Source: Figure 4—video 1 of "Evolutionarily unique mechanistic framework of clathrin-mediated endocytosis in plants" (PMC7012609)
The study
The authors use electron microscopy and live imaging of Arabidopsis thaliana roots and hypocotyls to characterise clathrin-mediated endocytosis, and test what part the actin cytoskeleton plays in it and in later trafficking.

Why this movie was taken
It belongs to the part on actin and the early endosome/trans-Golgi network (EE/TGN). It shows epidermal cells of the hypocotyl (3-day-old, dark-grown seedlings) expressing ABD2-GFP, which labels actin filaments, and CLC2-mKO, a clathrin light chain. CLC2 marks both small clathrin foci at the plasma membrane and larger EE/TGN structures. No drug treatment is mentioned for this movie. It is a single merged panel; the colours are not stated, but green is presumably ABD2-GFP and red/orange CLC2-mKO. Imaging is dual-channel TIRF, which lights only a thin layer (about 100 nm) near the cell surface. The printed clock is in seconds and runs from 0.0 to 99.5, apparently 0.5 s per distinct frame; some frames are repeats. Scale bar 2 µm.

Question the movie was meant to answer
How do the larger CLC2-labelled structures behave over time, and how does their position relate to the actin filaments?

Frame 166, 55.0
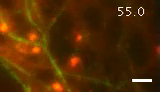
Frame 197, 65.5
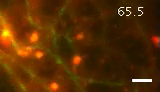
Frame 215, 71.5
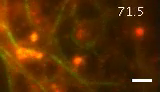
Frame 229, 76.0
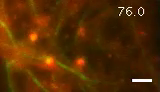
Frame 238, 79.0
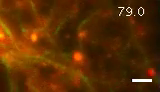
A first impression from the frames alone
Parked EE/TGN body carries a thin CLC2-positive stalk pointing at the actin strand. Seen: from about 59.5 to 73.5 s the close-ups show a short faint spur below the parked lobe. It keeps roughly the same direction, toward the actin strand passing below, while the lobe hardly moves. A separate faint focus lay below the lobe at 48.0-49.5 s. The notes do not mention the spur. Inference: it could be a clathrin-bearing tubule, a tether holding the body in place, or a small vesicle docked between TGN and actin. If it is a tether, it offers a cause for parking that does not need a filament on the body itself. Faint signal and the resolution limit make the shape uncertain.

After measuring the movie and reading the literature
Small clathrin spot beside a parked endosome
On one parked plant endosome in one movie, a faint clathrin-labelled spur really is visible for about 16 seconds, but it stays fixed in place while the endosome shifts and an actin cable drifts in, so nothing shows that it is a stalk tying the endosome to actin.

In these hypocotyl cells the larger clathrin-labelled bodies are the early endosome/trans-Golgi network. One stays near the same place from about 40 s until other material sweeps past it near 78 s. The first reader saw a thin stalk on it pointing at an actin strand and suggested a tubule, a tether or a docked vesicle. Everything here rests on one spur, on one body, in one movie.

The spur is real. Red below the body exceeds both flanks in 32 of 32 distinct frames from 59 to 74.5 s, with the colour of the body and not of actin. It is near blur-limited, so 'thin' is not shown. Nor is it unique: a weaker bulge was there at 46-58 s, and one other body gave a similar value.

The tether reading needs the spur to move with the body or the cable. It does neither in that window. The body shifts about 0.27 µm, yet the spur's position has slope 0.01 on the body's (95% interval -0.25 to 0.16). The tip does not follow the cable (r = 0.11); the cable comes to the tip and meets it at about 71-73 s. Against this, an earlier estimate nearer the body gave r = 0.39 and followed the body before 59 s and after 75 s; halo probably explains that, but this is inferred.

The signal at the fixed spot comes on near 58 s and fades by 75-76 s. I read it as a small clathrin spot beside or under the body. A membrane pit fits the time course (hypocotyl lifetimes average 10-11 s with a tail), while a sub-domain or vesicle cluster of the same compartment fits its brightness, about twice that of membrane foci. The movie cannot choose. No gap from the body is resolved, so an anchored tubule also remains possible.

Cause of parking is untested: a faint strand touches the top of the body earlier and actin signal lies at its upper left at 65-69 s. Release could not be tested because the cable and another bright body cross the spot.

By eye, short side lobes occur in 2 of 5 other movies. The paper's passages and figures that I opened do not mention this spur, but show clathrin foci gathering at such bodies. Super-resolution work in roots shows clathrin zones and detaching vesicle clusters. What is left is an ordinary sight, of low interest.

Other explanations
1) Clathrin-bearing TGN tubule with an anchored far end that lengthens as the body shifts. For: continuity with the lobe, fixed far part. Against: no width below blur, no membrane marker. About 13%.
2) Tether to the actin cable holding the body. For: tip meets the cable at about 71-73 s, and the gap at 59 s is only about 0.6 µm, so a dim unresolved link is possible. Against: the tip does not follow the moving cable (r = 0.11), and the spur is present with measured gaps of 0.3-1.7 µm before contact (cable peak is noisy). Other filaments touch the body without the spur: a faint strand joins its top at about 47-51 s and green excess is highest on its upper-left side at 65-69 s (17). So a filament on the body itself is not excluded as the cause of parking. About 5%.
3) Halo, saturation or compression. For: the lobe is saturated, the file small and compressed, and the bottom body gives a similar bulge (30). Against: 32/32 frames, a fixed place while the lobe moves. About 7%.
4) The focus at 48-49.5 s as the same object: no continuity shown.

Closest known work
Nearest: PMC7012609 (source, opened). Clathrin foci gather at the edge of, and reach, a stationary EE/TGN (Figs 5A, 6B). Same: small focus beside a large parked body. Differs: there the foci move in; here the spot stays and the body shifts.
PMC7997971 (opened, passages): super-resolution in Arabidopsis root with CLC2-mKO; a clathrin zone on the TGN, parts leaving as vesicle/bud clusters, TGN called tubulovesicular. Differs: root, no actin channel.
PMC9818705 (opened, passages): review of TGN zones and detachment.
Seen only as search hits: PMC5853478 (ER-Golgi tethering), PMC3432474 (myosin XI-K vesicles).
Left as new: only the description of this one spot.

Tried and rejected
Two-Gaussian fit of lobe plus spur: spur width hit its bound in nearly every frame, positions not used. Two tracking scripts crashed and one stopped part-way; a check supplied the missing parts. Row measure near the lobe replaced by rows 68-71 with a local baseline because of halo; both are reported. The 53-59 s and 62-67 s slopes (-0.39, -0.26) have 11-13 points and were not used. The lobe's upper-right wing was seen but not followed. Spur frequency per body in other movies was not counted.

